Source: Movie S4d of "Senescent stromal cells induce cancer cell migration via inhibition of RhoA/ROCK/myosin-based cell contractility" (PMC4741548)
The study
The authors expose T47D human breast cancer epithelial cells to serum-free medium conditioned by senescent human fibroblasts (Sen CM; fibroblasts made senescent with bleomycin). They ask how the secreted factors affect cell shape, cytoskeleton and migration, using drugs against microtubules, actin, Rho, ROCK and myosin II.

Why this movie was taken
It belongs to a set testing actomyosin inhibitors together with Sen CM. Here the drug is most likely blebbistatin (25 µM in the figure legend), which inhibits myosin II. The others in the set are latrunculin B, CT04 (Rho inhibitor) and Y27632 (ROCK inhibitor). Phase contrast, 10x objective, no fluorescent marker; a single cropped field. Cells were placed in the test medium about 24 h before filming. One frame every 15 min for 36 h; the clock shows hours. Scale not stated.

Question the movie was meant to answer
What do the shape and movement of T47D cells in Sen CM look like over 36 h when myosin II is inhibited?

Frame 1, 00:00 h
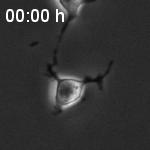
The system is a T47D breast cancer cell whose shape reflects a balance of forces. Actin polymerisation pushes the edge outward, microtubules support long extensions, adhesions hold them to the dish, and myosin II pulls on actin to retract the edge and drag the rear forward. In ordinary culture T47D cells are luminal epithelial cells that grow as cohesive, cadherin-joined islands. Here, factors secreted by senescent fibroblasts have acted for about a day, probably with blebbistatin blocking myosin II, so the movie tests how the cell shapes itself and moves when contractility is low.

The cell is already far from an epithelial form. Its body stays compact and thick, as the bright phase halo shows, with a darker central region that is probably the nucleus. From its corners it sends out thin, flat processes: one ends in a forked, spread region, a short one leaves the opposite side, and a very long one runs to a neighbouring cell, though I can't tell which cell made it. This neurite-like shape fits protrusion and adhesion continuing while extensions fail to retract. One frame cannot show whether the processes are growing or are tails left by movement, nor separate the drug's effect from that of the conditioned medium.

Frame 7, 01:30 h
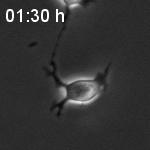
The cell translocates its body into one of its own processes, so the forked extension has acted as a leading process. For about 45 minutes the body barely moves while fine protrusions come and go along its flank. By 01:00 h it tapers into the base of the fork, and by 01:30 h the body and its dark, probably nuclear, region have advanced while the fork's tip stays nearly fixed, so the process shortens because the body fills it.

Behind it, the two opposite processes keep their ends anchored and their stalks lengthen, with the rear edge pulled inward between them. This partly answers the earlier question: these are largely trailing tails, though the shorter one also branches at its tip. Persistent rear adhesion with weak retraction could reflect low myosin II activity, but it isn't specific to it: a T47D cell filmed by the same authors in Sen CM without drug also trails an anchored tail for many hours. The body still moves, perhaps through traction at the front, microtubule motors or residual myosin. The link to the neighbour persists as that cell also shifts away.

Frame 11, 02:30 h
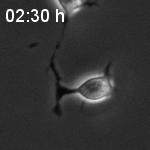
The cell keeps moving toward its leading process and gathers its two tails onto one stalk. By 01:45 h a thin, flat web bridges the gap between them, and by 02:30 h the body and probable nucleus have advanced further, leaving a T-shaped tail: a triangular pad with two arms, joined to the body by a narrow neck.

The web's outer edge and tail junction move away from the body while the tips stay nearly fixed, so this is not simple rear retraction, as my last note implied. Either protrusion fills the gap, or tension straightens the arms; phase contrast cannot distinguish these. The stretching neck fits forward traction against rear adhesions that have not been released; whether myosin inhibition is the reason isn't shown, since Sen CM alone also gives two rear arms that gather onto one stalk.

At the front, the body fills the leading process's base and its edge broadens. The neighbour partly returns, and the link persists with a small swelling, perhaps accumulated cytoplasm.

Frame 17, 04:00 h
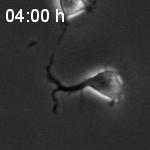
The cell turns its forked process into a broad leading edge. By 03:15 h the body is a wedge, with a thin front fanning out between two corners. One corner spike then shortens while the opposite corner stays active, sending out small irregular protrusions. This probably reflects branched actin polymerisation pushing a lamellipodium. The probable nucleus follows, so crawling continues without obvious rear release.

At the back, the stalk lengthens, and from about 03:30 h it thickens as the body tapers into it. The triangular pad narrows into a cord and both arms become kinked, though their junction stays nearly fixed. The web was therefore transient, and any tension that straightened the arms has probably slackened. Partial loss of adhesion or cytoplasm draining into the stalk could explain this; weak myosin pulling fits but isn't proven. A fine side strand keeps its place as the body passes, like a retraction fibre.

The link's swelling shifts toward the neighbour and disappears by about 03:15 h, consistent with moving cytoplasm.

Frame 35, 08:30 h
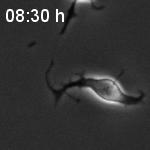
The cell nearly stops translocating and rebuilds its broad front into a two-ended, spindle-like form. By 04:45 h the fan is lost, leaving a smooth edge between two corners. One corner then spreads and narrows repeatedly, becoming a thick process with a curled tip by 08:30 h; the other shrinks to a small remnant strand. Protrusion has probably concentrated at one site, while the body and probable nucleus shift only modestly toward it.

The stalk is not just the passive tail my earlier notes implied. From about 05:00 to 05:15 h it sprouts side branches. One keeps its tip nearly fixed while its base slides rearward and its shaft thins, suggesting local adhesion and tension along the stalk. The old arms thin, and one shortens, so retraction is slow rather than absent. Ectopic branching fits weak myosin II restraint of protrusion, but conditioned medium could contribute.

The link forms a new bead at 04:15 h and separates, or thins out of sight, by 04:45 h. The neighbour's process later thickens and extends, but no clear reconnection is visible.

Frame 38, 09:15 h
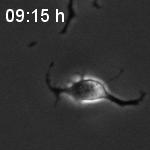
The cell reverses direction: the former tail stalk becomes its leading process, and the former front becomes its tail. At 08:45 h thin, flat protrusions spread from the stalk near the body, around the bases of the side branches. The body then moves into this region, slowly at first and fastest after 09:00 h, ending more than half a body length back with its dark, probably nuclear, region. The branching in my last note therefore probably marked a new front forming, and the curled process did not remain the dominant one.

The order, protrusion then body, suggests that new adhesions at the stalk win a tug-of-war between two attached ends. Meanwhile the old front draws out into a long, thinner process with its tip nearly fixed, and the remnant strand lengthens from an anchored tip, like a retraction fibre. Polarity is thus flexible although rear release stays poor. Neither needs myosin inhibition, because a cell in Sen CM without drug also moves back along its own tail stalk. What pulls the body is not visible; residual myosin or microtubule motors could contribute.

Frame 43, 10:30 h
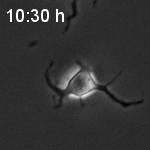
The cell halts its reversal and becomes multipolar, adding two anchor points across its long axis. The body still slides slightly frontward until about 09:45 h, then its flanks push out small protrusions on opposite sides, clear by 10:00 h. One broadens into a thin, flat corner and the other becomes a fine spike, turning the oval body into a four-cornered one. The probable nucleus shifts mainly sideways, toward the broader corner, as if traction now comes from several competing sites.

At the recent front, one arm keeps its tip while the other thickens and grows a small foot. The tail thins, and its curled end straightens and shortens slightly, so rear release remains slow. The remnant strand now joins the tail as the body withdraws from its base.

Extra protrusions fit weak myosin II restraint. Yet the edges between corners become straight or slightly concave, suggesting some tension remains, from the membrane or residual myosin.

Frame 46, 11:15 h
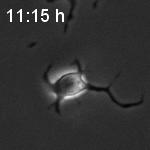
The cell resumes its reversed migration, so the multipolar state in my last note was a pause rather than a settled form. The lower arm at the recent front first loses its foot, straightens and extends. By 11:00 h its base widens into a thin web toward the body, and by 11:15 h the body fills the fork where the two arms met. The probable nucleus moves steadily the same way, about half a body length in all, so the front's adhesions again seem to be winning the tug-of-war.

The flank anchors have different fates. The fine spike shrinks to a faint remnant as the body slides past. The broader corner narrows into a process whose tip holds its place, so it becomes another trailing tether. The tail's neck more than doubles in length while its far end barely moves. Forward traction thus continues without rear release, although the other front arm does shorten slightly, so withdrawal is possible for small processes.

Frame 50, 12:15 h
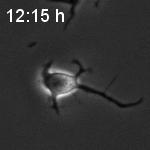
The cell keeps crawling the same way, by about a third of a body length, and its pull now straightens the tail. The body and probable nucleus move into the space between the two front arms, whose bases merge into a smooth, curved front while their tips stay nearly fixed. The lower arm briefly broadens at 11:30 h, then narrows again, so protrusion there doesn't become a stable lamella.

Between 11:30 and 12:00 h the tail loses the kink where the old remnant strand joins it. The junction slides sideways as the strand lengthens from a nearly fixed tip, so an adhesion near the kink has probably yielded to tension. The tail's far end still holds, so release is local rather than general. That tension need not come from myosin II in the tail; front traction could load it.

The flank process is not merely the passive tether I described: it sprouts a side branch by 11:30 h and its outer part bends into a hook, consistent with weakly restrained protrusion away from the front.

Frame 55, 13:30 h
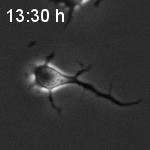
The cell keeps crawling the same way, by roughly 40% of a body length, and its rear is drawn into a cone. The front edge advances fastest after 13:00 h, with the probable nucleus close behind it. The bases of the tail and flank process meet on one neck by 13:15 h and then hold nearly still, so the body stretches away from them. This repeats the gathering of tails onto one stalk at 02:30 h. The cause is probably front traction against persistent rear adhesion; a cell in Sen CM without drug gathers its tails in the same way, so it need not depend on myosin inhibition.

Small processes are remodelled more readily. The upper front arm extends by 12:45 h, then becomes a short stub as the body passes its base; the lower arm lengthens from a nearly fixed tip and kinks. The flank hook straightens and fades, the old side strand shortens, and a fine spike near the neck comes and goes. Weakly adherent extensions can therefore retract, while the main tail's far end stays anchored.

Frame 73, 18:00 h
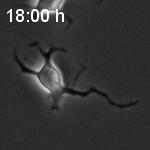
The cell stops migrating and becomes multipolar again, now for hours, with its body held among several anchored processes. The advancing front is replaced by a new process that appears by 14:15 h and grows into a thick, curved arm. The upper stub I described regrows, its base widens by 16:30 h, and by 17:15 h it is forked. One branch reaches an isolated dark patch, perhaps debris or cell material left behind.

The rear cone shortens by 15:45 h as the body becomes polygonal, then the body elongates and shifts slightly toward the tail and lower arm. The tail's far end still holds, but its stalk becomes wavy and slides sideways, so it has probably slackened. The side strand keeps its tip, thins and looks disconnected by 18:00 h, suggesting it stretched until it broke.

Last, between 17:15 and 18:00 h, the lower arm's base spreads into a broad, thin protrusion, perhaps a new front. Having this many processes at once is a better candidate for weak myosin II restraint than the tail's persistence, because a comparison cell in Sen CM alone keeps a long tail but mostly carries only one process.

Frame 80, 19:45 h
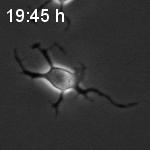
The cell turns back toward its tail, so the broad protrusion in my last note did not become the new front. By 18:30 h it has collapsed into a narrow process, which later forks at its tip. The tail near the body becomes active instead: a spur sprouts from its underside, and from 19:00 h the base of the side strand thickens. The body and probable nucleus shift about a third of a body length toward it, shortening the near part of the tail. By 19:45 h the body bulges there, with granular cytoplasm ahead of the probable nucleus.

As at 09:15 h, local protrusion probably builds the adhesions that win the tug-of-war. The curved arm and forked process keep their tips nearly fixed while their bases stretch, and one fork branch now looks detached. Rear tips thus still hold while the body leaves, whatever limits their release.

The side strand meets the tail again by 18:15 h, so it had probably thinned beyond resolution rather than broken.

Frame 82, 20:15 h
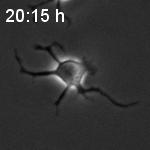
The cell steers off its tail and advances toward the side-strand region, so the tail itself is not becoming the leading process, as my last note suggested. By 20:00 h a faint, flat protrusion stands beside the body where the side strand lay, and by 20:15 h it is broader and further out. It is probably a thin, actin-driven lamella that incorporated or replaced the strand. The body and probable nucleus follow by about a third of a body length, as in earlier turns.

The pull loads the other attachments. The curved arm and lower process straighten and lengthen as their bases follow the body while their tips hold. The fork junction slides toward the body, so adhesion there has probably yielded locally. The "detached" fork branch now visibly joins that junction, so it had probably only thinned.

The lower process loses its side branch and the tail spur shrinks, so small extensions still retract, while the tail's far end stays anchored.

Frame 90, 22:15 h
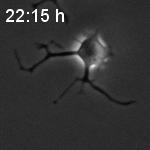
The cell now migrates persistently along the course it took at 20:15 h, carrying its body and probable nucleus about one body length. The flat side protrusion is briefly a faint patch at 20:30 h. By 21:00 h thin protrusions span the front, and they keep changing shape as the body follows, which suggests continued actin-driven protrusion and new adhesion over a broad edge.

Behind, the four processes gather into two pairs: the curved arm with the forked process, and the lower process with the tail. By 21:30 h each pair shares a stalk, and both stalks then lengthen while all four tips stay nearly fixed. This repeats the gathering seen at 02:30 and 13:30 h, probably because loaded tethers zip together as the body withdraws between them. The curved arm swings sideways and bends at a new point, so adhesions along its shaft have probably yielded while others hold. Front traction is thus strong enough to peel adhesions locally without freeing the rear tips.

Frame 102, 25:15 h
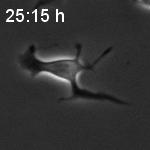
The cell reverses again, so the broad front in my last note did not last, and the stalk shared by the curved arm and forked process becomes its leading side. By 23:15 h the old front has collapsed into one footed process and the body tapers into this stalk. A rival, thin, flat sheet spreads across the junction of the two lower processes at about 23:30 h and narrows back into cords by 24:15 h, so two old attachment sites probably compete. From 24:15 h the fork between the upper arms fills with a broad, flat protrusion, which takes in their bases; by 24:45 h the curved arm's outer part has disappeared, retracted or incorporated. The probable nucleus follows by about one body length, and the body is drawn into an elongated wedge.

Old tethers thus provide ready-made adhesions for new actin-driven protrusion, as at 09:15 h. The former front process keeps its tip while its base stretches into a thin, kinked link. The longer lower process stays anchored but thickens strongly, perhaps because the brief sheet collapses into it or cytoplasm enters it, while its shorter partner shrinks as their junction slides toward its fixed tip. A flank spike thickens into another trailing process.

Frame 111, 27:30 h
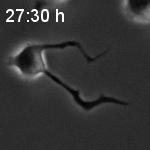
The cell keeps crawling the way it turned, but its broad front is temporary again. The front spreads until about 26:00 h, and the probable nucleus moves into it fastest between 25:30 and 26:30 h. By 27:30 h the thin margin has narrowed to a small point and the body has become compact and bright-edged. Protrusion has probably weakened after the body caught up, though a pause in front adhesion could look similar.

A dark corner of the front shifts back along the flank and merges with the upper tether by 26:45 h. The flank spike is also folded in: its anchored tip becomes a bend in a single stalk leading to the old front link. The lower stalk's near part straightens and more than doubles in length, while its middle bows sideways and its tip holds, so tension is uneven, probably because adhesions along the shaft carry the load. Its short partner retracts completely by 27:00 h, so low myosin II activity, if blebbistatin is acting, doesn't abolish small-scale withdrawal.

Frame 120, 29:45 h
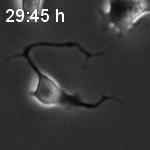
The cell reverses again, and the lower trailing process becomes its leading side. From 28:15 h the base of this process widens where it joins the body. The body and probable nucleus then move toward it by more than a body length in all, fastest after 29:30 h. By 29:45 h a broad, flat pad lies ahead of the body. As at 09:15 h, an old tether probably supplies the adhesions for new protrusion, while its outer end thins and retracts slightly, perhaps as cytoplasm moves inward. This process carries the tail tip laid down at 09:15 h, which has crept by less than a body length in 20 h, so a very old attachment can still be reused.

The former front's small point holds its place and is drawn into a thin tail, which supports my earlier suggestion that protrusion there had weakened. By 29:00 h it meets the upper tether at a junction, and both then share one lengthening stalk, the same gathering seen in earlier turns. The upper tether also sprouts a small branch at its bend.

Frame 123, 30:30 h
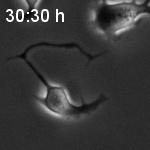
The cell keeps crawling along its lower process, which is now filling out into a broad, curved front. The body and probable nucleus advance by a bit over half a body length, mostly before 30:15 h, then slow. The pad just ahead of the body persists, and by 30:30 h the thick, flat region reaches much further along the process, to a blunt foot, while the thin outer tip is gone. The tip has probably been withdrawn or absorbed as cytoplasm and new actin-driven protrusion widen the shaft. A small bump on the front's flank becomes a fine spike.

Behind, the stalk lengthens by more than half and straightens as the body pulls away from a nearly fixed junction. A rear corner is likewise drawn into a fine strand from a tip that holds, like a retraction fibre. At the stalk's far end, one small branch shortens. Front traction with only minor rear withdrawal again fits low myosin II activity, without proving it.

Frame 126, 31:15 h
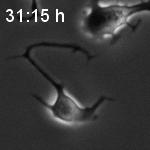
The cell keeps advancing, but the broad front in my last note is already narrowing. The body and probable nucleus move by roughly half a body length, mostly before 30:45 h, then slow. The thick region beyond the body thins to a bent process with a new fine tip, while a dark, flat pad stays at its base and the front's fine spike disappears. Protrusion has probably shrunk back toward the body, or the body has drawn cytoplasm out of the shaft.

At the rear, a small protrusion appears beside the stalk's base by 31:00 h, and by 31:15 h a thick neck fills that corner. This could be the start of another reversal, or just the rear being drawn into a cone. The rear-corner strand lengthens and thickens from a tip that holds, and the stalk lengthens slightly. The upper tether's outermost branch shortens, mainly after 30:45 h, and its bend smooths, so local release continues despite anchored tails, consistent with low but perhaps not absent myosin II activity.

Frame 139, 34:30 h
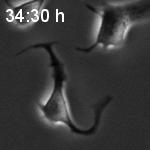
The cell reverses again, toward its rear stalk, after that stalk's anchorage partly gives way. Between 31:45 and 32:15 h the sharp bend in the upper tether disappears: the junction slides sideways and the stalk swings into a shorter, straighter path, forming a T. A loaded adhesion at the bend has probably yielded, while the outer branch tip still holds. At the same time a second neighbour, which has crawled in from the field's edge, reaches the tether's other end, so contact with it may have triggered or helped this release.

The two cells stay in apparent contact from about 32:00 to 34:00 h while that end of the tether shortens almost to the junction. They are apart by 34:30 h, so no lasting junction forms. Contact-induced retraction, residual myosin II activity and passive recoil could each explain the shortening.

The body continues frontward until about 33:00 h, so the thick neck in my last note was not yet a new front. A swelling then grows along the stalk, becoming broad and ragged by 34:30 h, probably from cytoplasm entering and new actin-driven protrusion. The probable nucleus moves back, the body becomes triangular and the rear-corner process shortens almost completely. The old front is left as a long, curved process.

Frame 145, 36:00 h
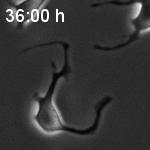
The cell doesn't complete the reversal in my last note. The body and probable nucleus drift about a third of a body length away from the rear stalk, and the stalk's swelling thins into a longer neck. After 35:30 h the swelling breaks up into small branches and a sideways kink, while a fine spike grows from the body's flank. Protrusion has probably scattered instead of consolidating into a front. The T-junction slides sideways as its long arm stretches from a fixed tip and its short arm is absorbed, so release is again local. The old front process keeps its far end and thickens there.

The second neighbour shows the same behaviour: as its body departs, it draws out two long tails, and the lower tip, left near the site of contact, slips only slowly.

Over 36 h, the cell thus moves and repolarises repeatedly but stays branched and tethered. A cell in Sen CM without drug also keeps a long tail and reverses along it, but carries fewer processes. Extra branching is therefore the feature most likely to reflect weak myosin II contractility, and one cell per condition cannot settle it.

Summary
The T47D cell moves through competition between attached ends: actin-driven protrusion and new adhesions probably pull the body one way, while older adhesions resist. Fronts form and the body follows, but rears release slowly and only locally, leaving long tethers. The cell starts compact with several processes, linked to a neighbour until about 04:45 h, and crawls into its forked process. At 08:45–09:15 h its tail stalk becomes the front. It pauses in multipolar form at 10:30 h and again, for hours, by 18:00 h. It then turns back and migrates with a broad, changing front from 20:15 to 22:15 h. It reverses again by 25:15 h, after a rival sheet elsewhere collapses, and by 29:45 h, each time along an existing process. A sharp tether bend gives way at 31:45–32:15 h as a second neighbour touches that tether, and another reversal starts by 34:30 h but is not completed. By 36:00 h protrusion is scattered and the body remains suspended between two long processes.

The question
The movie answers the descriptive question clearly for this cell. It keeps a compact body with long, thin, branched processes throughout (00:00, 18:00 and 36:00 h). It remains motile but not directionally persistent: bouts of crawling alternate with pauses (10:30 and 18:00 h) and reversals (09:15 and 29:45 h). One tail tip creeps by less than a body length between 09:00 and 29:00 h, yet smaller processes retract.

The authors' comparison movies narrow what can be blamed on myosin II. A cell in Sen CM alone also keeps a tail for over 20 h, gathers tails onto one stalk and moves back along that stalk, so these need no inhibitor. The clearest difference is branching: typically about three resolvable process tips here against one there. This fits work in dendritic cells, where actomyosin retracts competing protrusions (PMC7265309). A cell in fresh medium stays round and unbranched, so long processes themselves probably come from Sen CM. With one cell per condition, an uncertain file match and blebbistatin's poor solubility and light sensitivity (PMC4886532), the drug's contribution remains likely rather than shown. Many cells, blebbistatin in control medium and a readout of myosin activity are needed.

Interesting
First, old tethers repeatedly become fronts (09:15, 25:15 and 29:45 h). Retained adhesions or microtubules may act as a memory of earlier polarity. The pattern is clear and also occurs without drug; the mechanism is a guess. Paxillin and microtubule imaging, with laser cutting of one tether, could test whether cutting redirects reversal.

Second, separate tails gather onto shared stalks (02:30, 13:30, 21:30 and 29:00 h). Membrane tension may zip them together as the body withdraws, although webs of new protrusion could contribute. I am confident of the gathering, less so of tension. A membrane-tension probe and an actin reporter could separate these explanations.

Third, thickness seems to shift along processes: a swelling moves along the link by about 03:15 h, and the lower process thickens by 25:15 h, just after a flat sheet at its base collapses. This could be cytoplasmic flow, microtubule-based transport or folded-in protrusion. Confidence is low, because phase contrast doesn't measure volume. Tracking cytosolic GFP and labelled organelles, with low-dose nocodazole, would test it.

